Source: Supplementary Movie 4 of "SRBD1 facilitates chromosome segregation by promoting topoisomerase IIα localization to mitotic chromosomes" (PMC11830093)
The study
The authors ask what SRBD1, a little-studied protein with putative nucleic acid binding motifs, does in the cell cycle. In human HCT116 colon carcinoma cells, both SRBD1 copies carry an mAID-mClover degron tag, so adding the drug 5-Ph-IAA makes the cells rapidly destroy the protein.

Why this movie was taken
It is the SRBD1-degraded example for degron clone 2; the matching control of the same clone, given DMSO, is a separate movie. Cells were held in G2 with the CDK1 inhibitor Ro-3306 (16 h), given 1 µM 5-Ph-IAA for 1 h, then washed and released immediately before imaging. Red is histone H2B-mCherry, which marks chromatin; the spindle and cell outline are not labelled. Single panel, live spinning-disk confocal, 60x objective. The methods give 12-16 planes 1 µm apart, every 2 min for synchronized cells; how planes were combined is not stated. No clock or scale bar is visible in the frames supplied, and many file frames are repeats.

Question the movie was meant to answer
How do the chromosomes behave over time in a cell released from G2 after SRBD1 has been degraded?

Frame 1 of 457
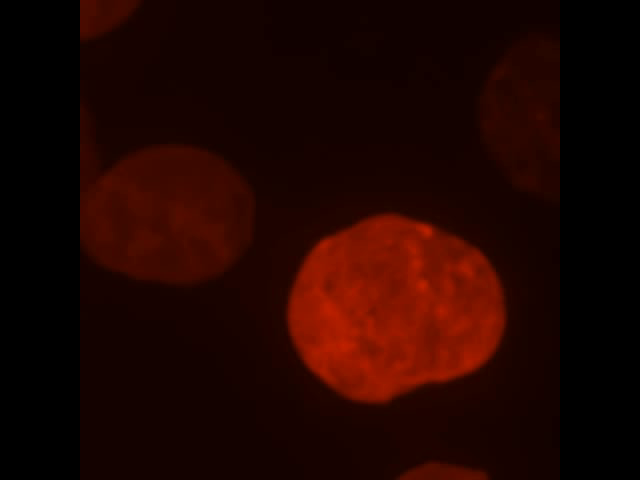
The central cell is poised in late G2, with its DNA presumably replicated and its chromatin still spread through an intact-looking nucleus. H2B-mCherry fills a large, smoothly bounded, shallowly indented nucleus with mottled texture, a few denser foci and no separate chromosome threads. That fits a cell whose CDK1 has only just been freed from Ro-3306, although H2B alone cannot prove the stage or show the nuclear envelope itself. The dimmer neighbours also have interphase-like nuclei; their weaker signal probably reflects lower reporter expression or a different focal depth.

In human cells generally, active CDK1–cyclin B drives entry into mitosis. Condensins and topoisomerase II compact and disentangle the sister chromatids, the envelope breaks down, and microtubules capture kinetochores and align the chromosomes. Once all are attached, the spindle checkpoint relents, separase cuts cohesin and the sisters are pulled apart.

Here SRBD1 should already be largely gone after an hour of 5-Ph-IAA, though its mClover tag is not shown. Because the drug came after the 16 h G2 hold, the experiment asks what SRBD1 does from late G2 onward: whether chromosomes condense, align and separate normally without it. Nothing in this nucleus yet shows a defect, and judging one will need the DMSO control.

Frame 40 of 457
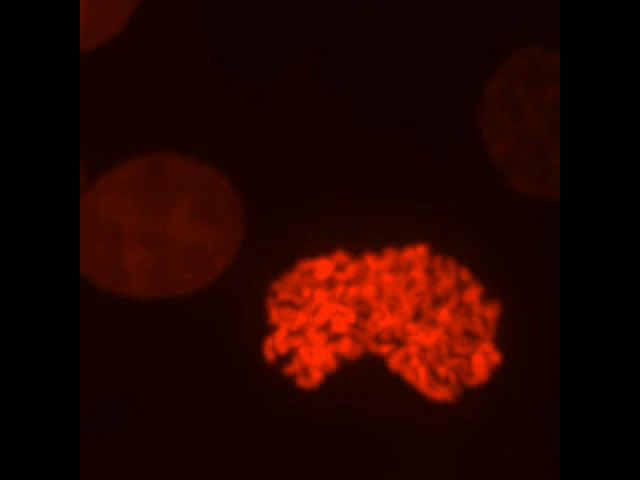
The cell has entered mitosis and is packing its chromatin into separate chromosomes, so SRBD1 degradation has not blocked this step here. The mottled nucleus first shrinks and turns granular, then the grains sharpen into short, winding threads with dark gaps between them. H2B-mCherry brightens as the same histones crowd into less volume. This is what CDK1–cyclin B, freed from Ro-3306, would drive through condensin; whether the compaction is fully normal needs the control.

The shallow indentation deepens into a broad cleft, leaving a bean-shaped chromosome mass. In other human cells, centrosomal microtubules and dynein dent and pull the prophase envelope, so a centrosome may sit in this cleft, but neither is labelled. The smooth border becomes knobbly, with chromosome ends protruding, suggesting that the envelope is breaking down or has just gone: late prophase to early prometaphase. No metaphase plate has formed yet.

The neighbouring nuclei that remain in view stay interphase-like, so entry is not synchronous across the field.

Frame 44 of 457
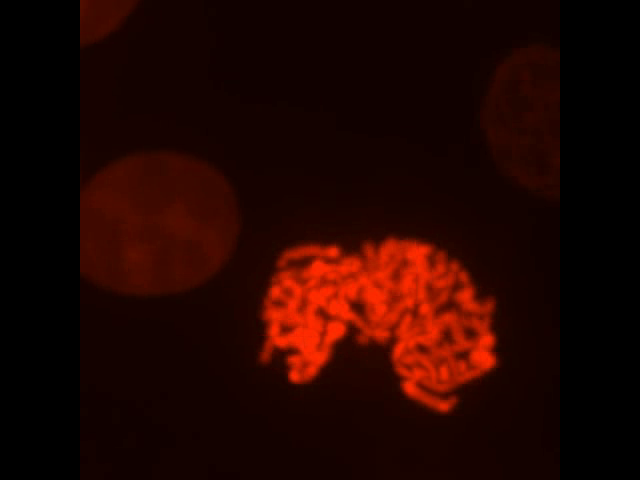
The cell has now very probably lost its nuclear envelope and begun prometaphase, as its chromosomes are no longer held inside one common outline. In a single recorded step, about 2 min if the stated interval applies, the winding threads become cleaner, straighter rods with wider gaps between them. A long chromosome lifts off the surface on the far side from the cleft, another lies apart at the tip of one lobe, and other ends project outward. Long rods this distinct suggest that condensation continues after SRBD1 degradation; H2B does not resolve whether the sister chromatids within each are properly disentangled.

The cleft also deepens, turning the bean into an arch. In other human cells, microtubules invade at envelope breakdown and push or pull chromosomes around the growing spindle, so the cleared space probably holds spindle microtubules, here unlabelled. Nothing is aligned yet, as expected this early, and the neighbours remain in interphase.

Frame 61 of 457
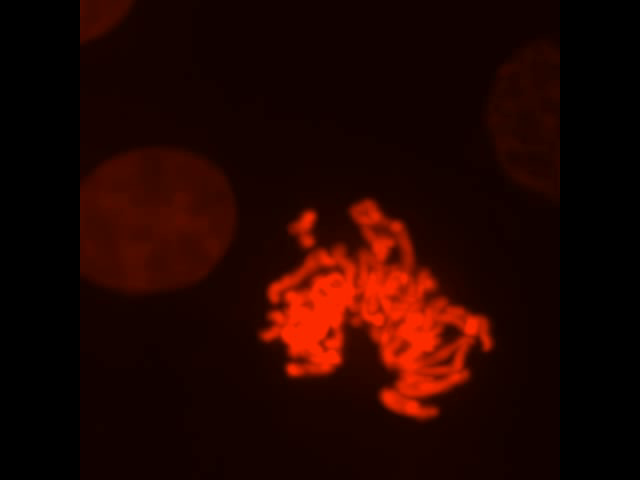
The cell is now in prometaphase proper: nothing confines its chromosomes any more, and something is moving them individually, which confirms that the envelope has gone. In about two recorded steps, probably 4 min, a small forked piece moves clear of the far side from the cleft, and long arms beside it reach outward as a loop. In one lobe the rods crowd into a dense clump; in the other they spread into a fan of straight strands that meet at an outer knot.

In other human cells, dynein and spindle microtubules pull kinetochores inward while chromokinesins push arms outward, which could produce both patterns. The straight strands may be arms under tension, or still entangled with neighbours; H2B cannot distinguish these. The cleft narrows but stays clear, consistent with an unlabelled spindle there.

No plate is forming yet. Such scatter can be normal this early, so it is not yet evidence of an SRBD1-loss defect; what matters is whether these chromosomes are gathered in.

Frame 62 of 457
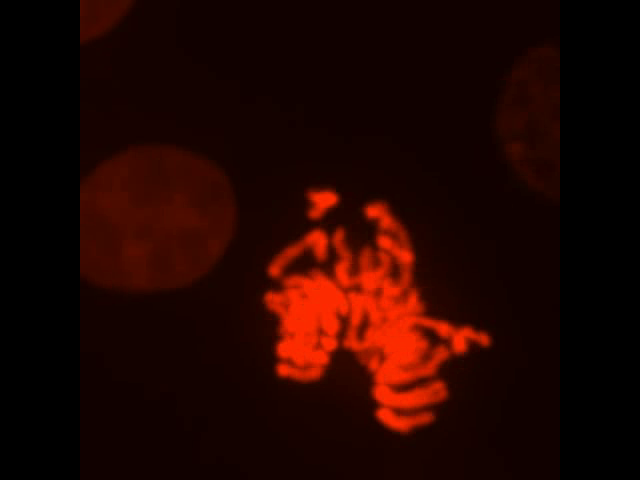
The spindle is probably now pulling on individual chromosomes and sorting them, because within one recorded step (about 2 min if the stated interval applies) several move independently. The fan of strands that met at the outer knot has largely come apart: most of its rods now lie as separate, gently curved bars stacked side by side at the lobe's tip, while one thin strand still reaches the knot. Most of those contacts were therefore temporary. The remaining strand could be a stretched arm or a chromosome still caught on its neighbour, which H2B cannot tell apart.

On the far side, a sharply bent chromosome lifts off the dense lobe, its apex pointing outward. A bend like this can form when a kinetochore is pulled and the arms trail, though no kinetochore is marked here. The forked piece turns and stays detached, so it has not yet been gathered in. Chromatin now fills the inner end of the cleft, but no plate forms, still plausible for early prometaphase.

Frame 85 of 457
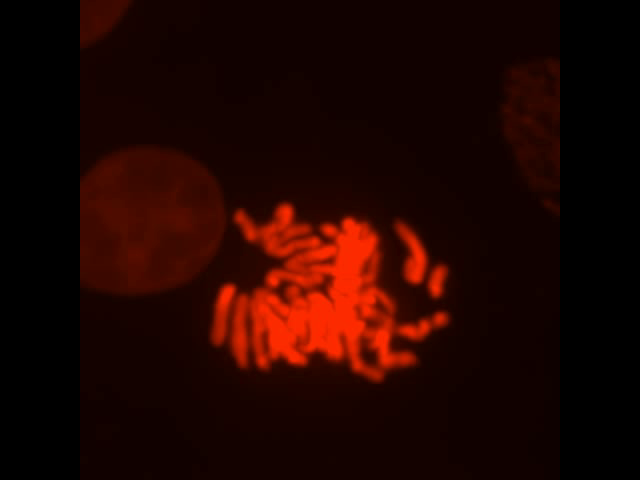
The cell keeps all its chromosomes mechanically linked while the set turns by roughly a quarter turn over about three recorded steps (perhaps 6 min): the cleft, both lobes and the detached chromosomes all swing round together. The neighbours do not turn, so the motion belongs to this cell. In other human cells, dynein at the cortex rotates the spindle by pulling its astral microtubules; turning of the whole rounded cell is equally possible, because neither structure is labelled.

Within the turning set, chromosomes are still being sorted. More rods separate into a row of parallel bars in one lobe, while the other sends rods into the cleft, narrowing it. The bent chromosome and forked piece stay together on the outer side, so they have not been gathered in, and no single plate has formed. This is still prometaphase, not yet proof of a defect.

The neighbour beyond those outliers turns granular and thready, possibly starting prophase.

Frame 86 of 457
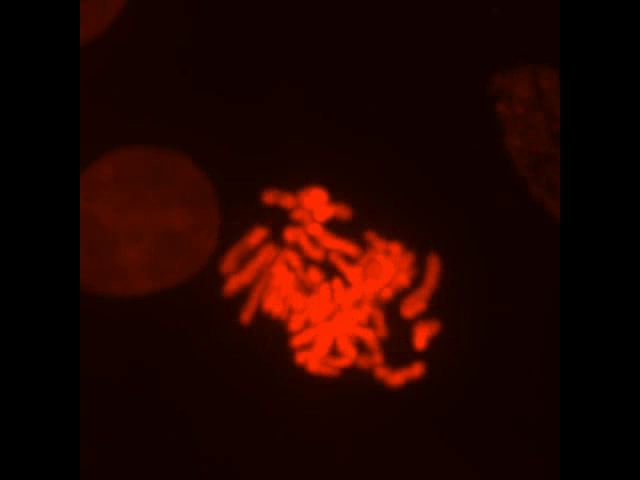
The chromosome set keeps turning as one linked body, now by perhaps 30–40° in the same direction within a single recorded step (about 2 min if the stated interval applies). The parallel bars, the rods of the other lobe and the outlying chromosomes all swing together while neighbouring nuclei barely move. Such a shared turn favours rotation of the whole spindle or the whole rounded cell over separate chromosome movements; H2B still cannot say which.

Within the turning set, the chromosomes are also being rearranged. The open cleft is reduced to small gaps as rods cross it, and on one edge several arms splay from a common dense centre. In other human cells, prometaphase chromosomes often form a rosette, with kinetochores held near the spindle and chromokinesins pushing arms outward; this may be a partial version.

The outliers, including the bent chromosome and forked piece, ride along but remain ungathered, and no plate has formed. The granular neighbour has become brighter and its border knobbly, so it is probably advancing through prophase as well.

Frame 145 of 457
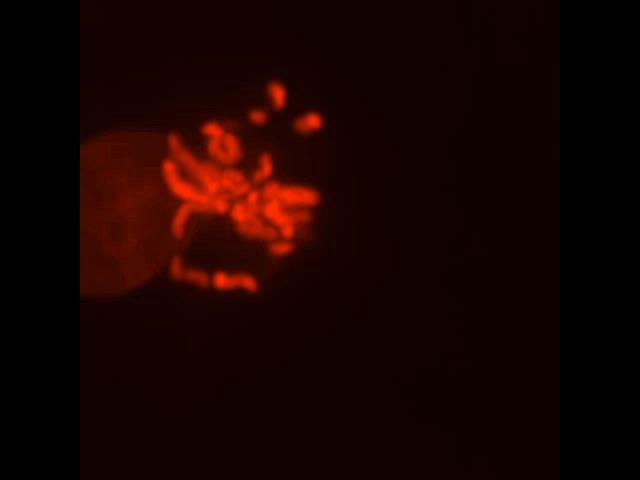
The cell is still in prometaphase: its chromosomes begin to gather into a ragged band, but several remain outside it. Over nine recorded steps (about 18 min at the stated interval), the shared turn carries the outliers around the set, then slows. The chromosomes between them draw into an uneven bar that breaks into two clusters, then rejoins as a band with arms splaying from both ends. Spindle forces could produce this, with kinetochores held near the middle and arms pushed outward.

A few chromosomes lie in a row on one side of the band and three short pieces on the other, so they may be stranded toward opposite spindle poles, though no poles are labelled. This is not specific to SRBD1 loss: in the DMSO control of the same clone, rows of unaligned chromosomes also flank the band about 35–50 min after envelope loss and are later gathered in.

The visible chromatin shrinks to about half its former area while the interphase neighbour keeps its brightness. Part of the set has therefore probably moved out of the imaged planes, as it might when the cell rounds up, so the short pieces may be partly seen chromosomes. No sister separation is evident. The second neighbour breaks into separate strands and leaves the field, so it too has entered mitosis.

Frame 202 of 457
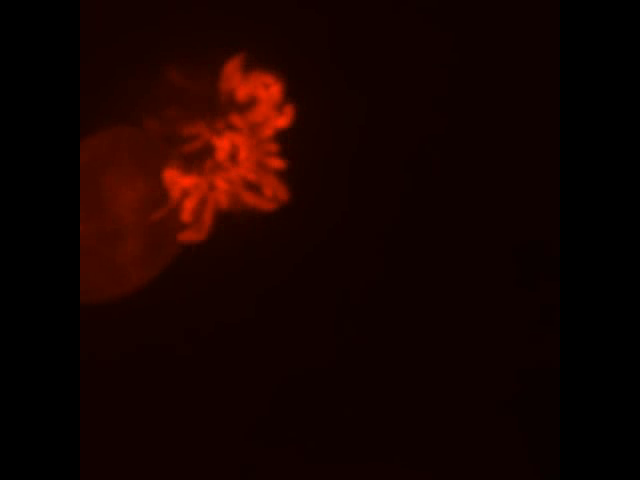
The cell is still in prometaphase about 50 min after envelope loss, but its ragged band proves to be part of a ring of chromosomes. Over ten recorded steps (about 20 min), the band turns by nearly a quarter turn, briefly draws into a denser bar and opens into loops and clusters. Then, for one step, almost the whole set faces the viewer as a broad rosette, with arms radiating from a sparse centre, before tilting back into a tangle with arms splaying from it. In other human cells, a prometaphase rosette and then an equatorial ring form as kinetochores attach to the sides of spindle microtubules before end-on attachment (PMC5832872). The arrangement therefore suggests that most chromosomes are organized around one spindle.

The visible chromatin first falls to about a quarter of its area at envelope loss and then doubles within four steps, which supports the suspicion that chromosomes leave and re-enter the imaged planes. The outlying short pieces disappear during this change, so their capture is unproven, and faint strands still lie beside the set.

No sister sets separate, so the spindle checkpoint is probably still holding anaphase. Such slow alignment is not by itself abnormal: the DMSO control of this clone still has unaligned chromosomes at the same age.

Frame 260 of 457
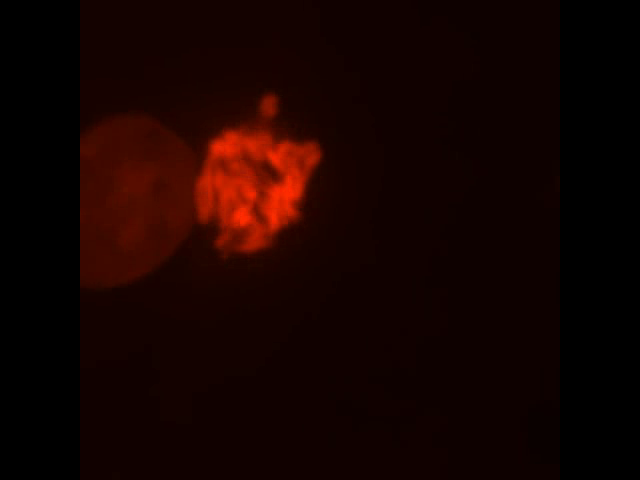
The cell gathers its chromosomes into a ragged plate and then very probably starts anaphase, but the sisters do not move apart. Over the first six recorded steps (about 12 min), the tangle becomes a bar with arms splaying mainly to one side, turns, and narrows until it is about 2.4 times longer than wide. That is less tidy than the DMSO control of the same clone, whose plate reaches three to four times.

Next the strands become finer and the bar loosens, and one step later it opens into a broad, rounded meshwork with small pieces outside it. Two steps after that, the mesh is more compact and coarser, with one piece still apart. In the control, anaphase begins the same way: the plate opens within one step into a rounded figure of finer strands, as sister chromatids come apart, and two steps later two sets lie either side of a clear gap. Here no gap opens in the same time.

Cohesin cleavage would free the sisters to be pulled, while DNA entanglements or residual linkages could keep them together. A plate tipping to face the viewer remains possible, but would not by itself thin the strands. At about 66–68 min after envelope loss, anaphase would come no later than in the control cell (about 95 min). The neighbour still in view remains in interphase.

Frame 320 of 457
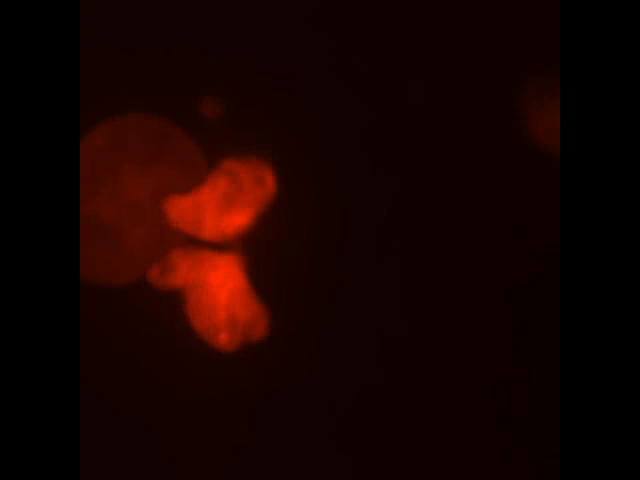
The cell now forces its chromatin into two halves that never part cleanly, which points to failed sister separation. The mesh first closes up over about four recorded steps into a dense, rounded mass instead of tipping back into a plate, which strengthens the reading that anaphase had already begun. The mass then stretches over about three steps (6 min), with loops and tips leading at both ends and its middle still packed with chromatin. In the DMSO control of this clone, two compact sets show a clear gap within about 4 min of anaphase onset. Here spindle forces are probably pulling the centromeres poleward while entangled or still-linked arms stay behind.

The waist then narrows, cut in first from one side, to a thick bridge that lasts about two steps before a thin dark slit separates two masses that remain close together, roughly 25 min after the mesh first opened. A cleavage furrow probably squeezed this chromatin, although no membrane is labelled; whether it cut the DNA or thin threads persist is unknown. Avian cells that lack PICH and have topoisomerase II inhibited likewise fail to disjoin sisters in anaphase, though their cytokinesis often aborts (PMC4686863). The smoother outlines suggest telophase has begun.

Two outlying pieces trail the mass; the one farther out stays apart and dims, and could form a micronucleus.

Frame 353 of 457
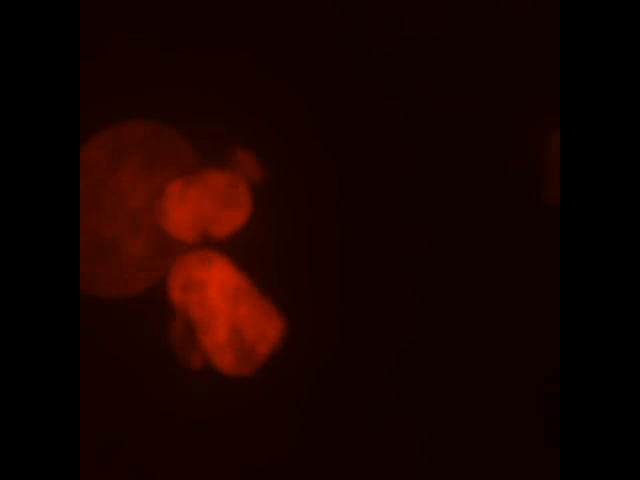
The cell is leaving mitosis and rebuilding two misshapen nuclei. Over five recorded steps (about 10 min), both chromatin masses dim, become mottled and gain smoother outlines, while the interphase neighbour keeps its brightness. The larger mass spreads over more area with nearly constant total signal, which fits decondensation: in other human cells, phosphatases reverse CDK1's work as envelope membranes wrap the chromatin, though no envelope is labelled here.

The smaller mass rounds up but leaves a lobe behind, which dims and shrinks to a nearly detached piece. The larger mass absorbs its side arm and becomes oblong, and a faint fragment appears beside it. These pieces could become nuclear buds or micronuclei, the expected product of chromatin that is not gathered into one compact set.

The growing size difference is weak evidence for unequal sharing. When the slit opened, the smaller mass held about 46% of the visible H2B signal; it now holds about 35%, while the larger mass has not gained, so part of the smaller one has probably left the imaged planes.

The dark slit persists without an obvious bridge, so the masses have not rejoined; thin DNA threads could still connect them. The earlier outlying piece fades from view, so its fate as a micronucleus is unproven.

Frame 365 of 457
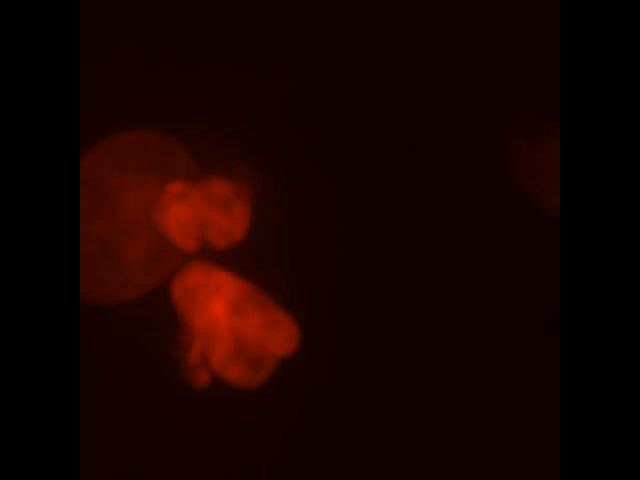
The two daughter nuclei take on more strongly lobed shapes as they re-form, so leaving mitosis is not smoothing out the uneven chromatin. Over probably two recorded steps (perhaps 4 min), the notch in the smaller nucleus facing its sister deepens, making it two-lobed, and a small bud shows on the opposite side. The larger nucleus flares at the end away from its sister, with a new indentation separating two lobes.

In other human cells, BAF cross-links chromosome surfaces so that the envelope wraps them as one nucleus; scattered or entangled chromatin is wrapped in lobes instead, which probably applies here. As the nucleus swells by import, gaps between its chromosome groups would then become clefts.

The fragment beside the larger nucleus now joins it through a thin arm, so it looks more like a bud than the separate micronucleus suggested earlier. The piece beside the smaller nucleus fades within one step, probably by leaving focus. The slit between daughters stays open with no visible bridge.

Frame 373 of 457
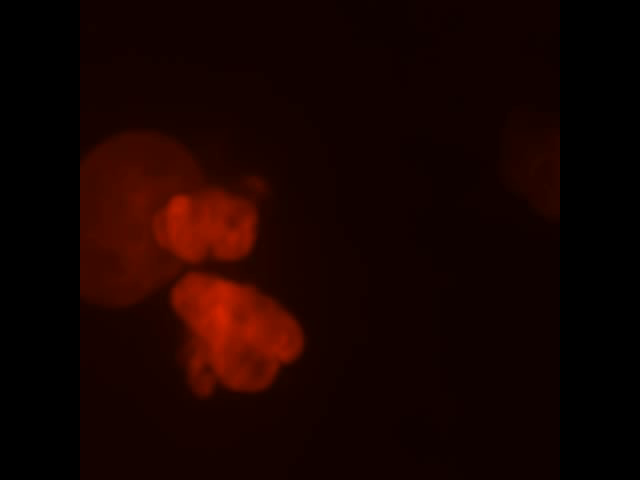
The daughters keep re-forming as lobed nuclei, and a small separate chromatin piece now lies beside the smaller one, so some chromatin is probably being left outside the main nuclei. This piece appears as a faint spot on the side away from the sister, within one recorded step (about 2 min if the interval holds). It could be the piece that faded earlier, returning to focus, or another one; if an envelope forms around it, it would become a micronucleus.

The smaller nucleus shows a dimmer side lobe and a brighter ridge, while its notch looks shallower, probably from slight turning as much as reshaping. The bud on the larger nucleus looks rounder, with a darker centre, and still appears joined. Dark patches within the nuclei could be reassembling nucleoli or gaps between lobes; H2B cannot tell.

The daughters shift slightly together and the slit stays open, so they are neither parting nor visibly bridged.

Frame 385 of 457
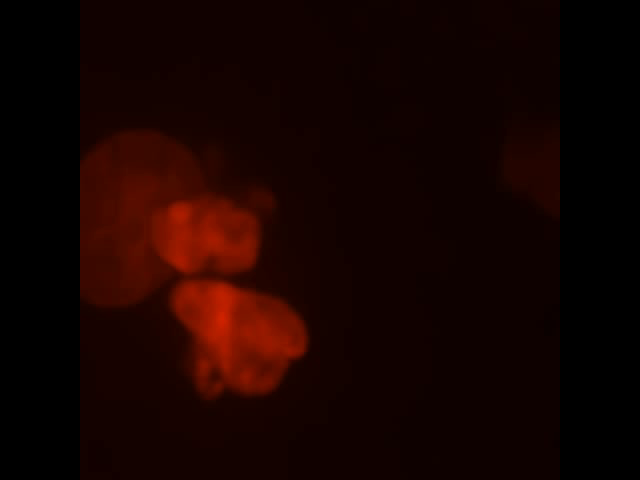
The daughter nuclei continue to decondense and probably swell, but their lobes persist, so the uneven packaging looks increasingly set in place. Over probably two recorded steps (perhaps 4 min), the smaller nucleus dims, smooths and widens slightly. Its side lobe blends into the main body, and its small dark spot broadens into a rounded, chromatin-poor patch. That patch may be a reassembling nucleolus, which excludes most chromatin, but H2B cannot separate this from a gap between lobes. The notch facing the sister remains. In the larger nucleus a bright ridge also remains, probably where lobes fold or overlap, and the attached bud now looks like a ring of chromatin around a dark centre.

The small piece beside the smaller nucleus stays throughout while growing broader and dimmer, as if decondensing or drifting from focus. Its persistence strengthens the case for a micronucleus, although its envelope is unlabelled. The slit narrows, so the daughters are not moving apart.

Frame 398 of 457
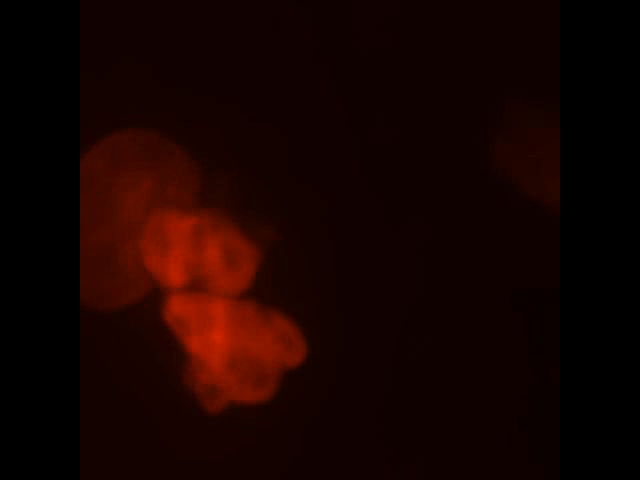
The daughter nuclei keep swelling into early interphase without becoming round, so the lobes laid down at mitotic exit persist. Over three recorded steps (about 6 min), the smaller nucleus widens, brightens overall and leans toward its sister, as if more of it now lies within the imaged planes. Its chromatin-poor patch, ringed by brighter chromatin, returns in successive steps, which favours a forming nucleolus over a passing gap, though H2B cannot prove it.

In the larger nucleus, the bud's base broadens and the gap beside it fills in, so the bud is probably being pressed against or absorbed into the main body as both expand. The bright ridge stays, as a lasting fold or overlap would.

The slit almost closes at one end. Swelling or overlap in depth could do this; so could two nuclei sharing one cell after failed cytokinesis, which the unlabelled membrane leaves open.

The small piece beside the smaller nucleus fades to a faint trace, weakening the earlier case for a micronucleus, although it may only have left focus. A second, fainter patch shows for a few steps on the side away from the sister, and could be another fragment or a lobe rising into focus.

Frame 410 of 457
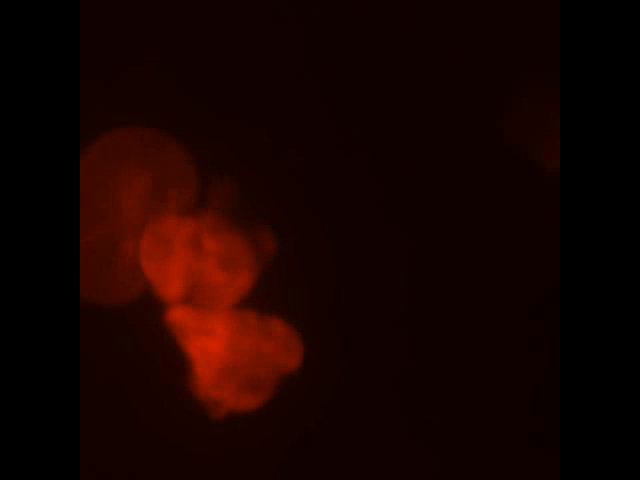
The daughter nuclei keep some chromatin outside their main bodies, so the missegregation in this division probably leaves micronuclei behind. The small piece beside the smaller nucleus returns in the same place and brightens over two recorded steps (about 4 min), so its earlier fading was probably a loss of focus, and the micronucleus reading regains strength. The second, fainter piece on the side away from the sister persists; it could be another fragment of this division or a lobe rising into focus. Whether either has an envelope is unknown.

The smaller nucleus has regained about 46% of the pair's visible H2B signal, the same share as when the halves separated, so the two daughters may hold similar amounts of chromatin despite their different shapes.

The larger nucleus fills in the gap beside its bud, leaving only a small tip, which supports the bud being drawn in as the nucleus swells. Its side lobe and dense ridge remain.

The slit between the daughters is now almost gone. The nuclei press together or overlap in depth, but their outlines still meet at a sharp notch, so fusion is not shown, and failed cytokinesis remains possible.

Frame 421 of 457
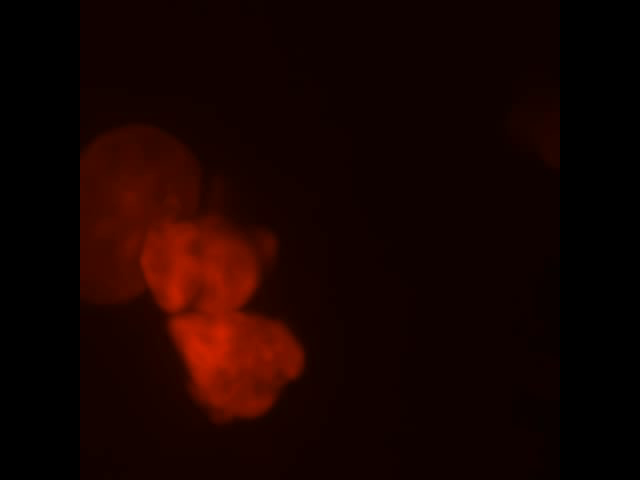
The daughter nuclei stay lobed and distinct as they settle into early interphase, and the only visible change comes in one recorded step (about 2 min if the interval holds). In the smaller nucleus, a dark cleft reappears between a bright ridge and the rounder lobe on the side facing the sister. The earlier notch was therefore probably hidden by a slight turn or focus shift, not smoothed away. The ridge would fit chromatin folded or overlapping where two lobes meet.

The small piece beside this nucleus becomes rounder and better defined and keeps its place, which further favours a micronucleus, though its envelope is unlabelled. The fainter second piece dims again, so it remains uncertain.

The larger nucleus keeps its ridge and side lobe, and its several chromatin-poor patches look clearer, possibly as nucleoli re-form. A thin dark line again separates the daughters, which argues against nuclear fusion; whether they share one cell is still unknown.

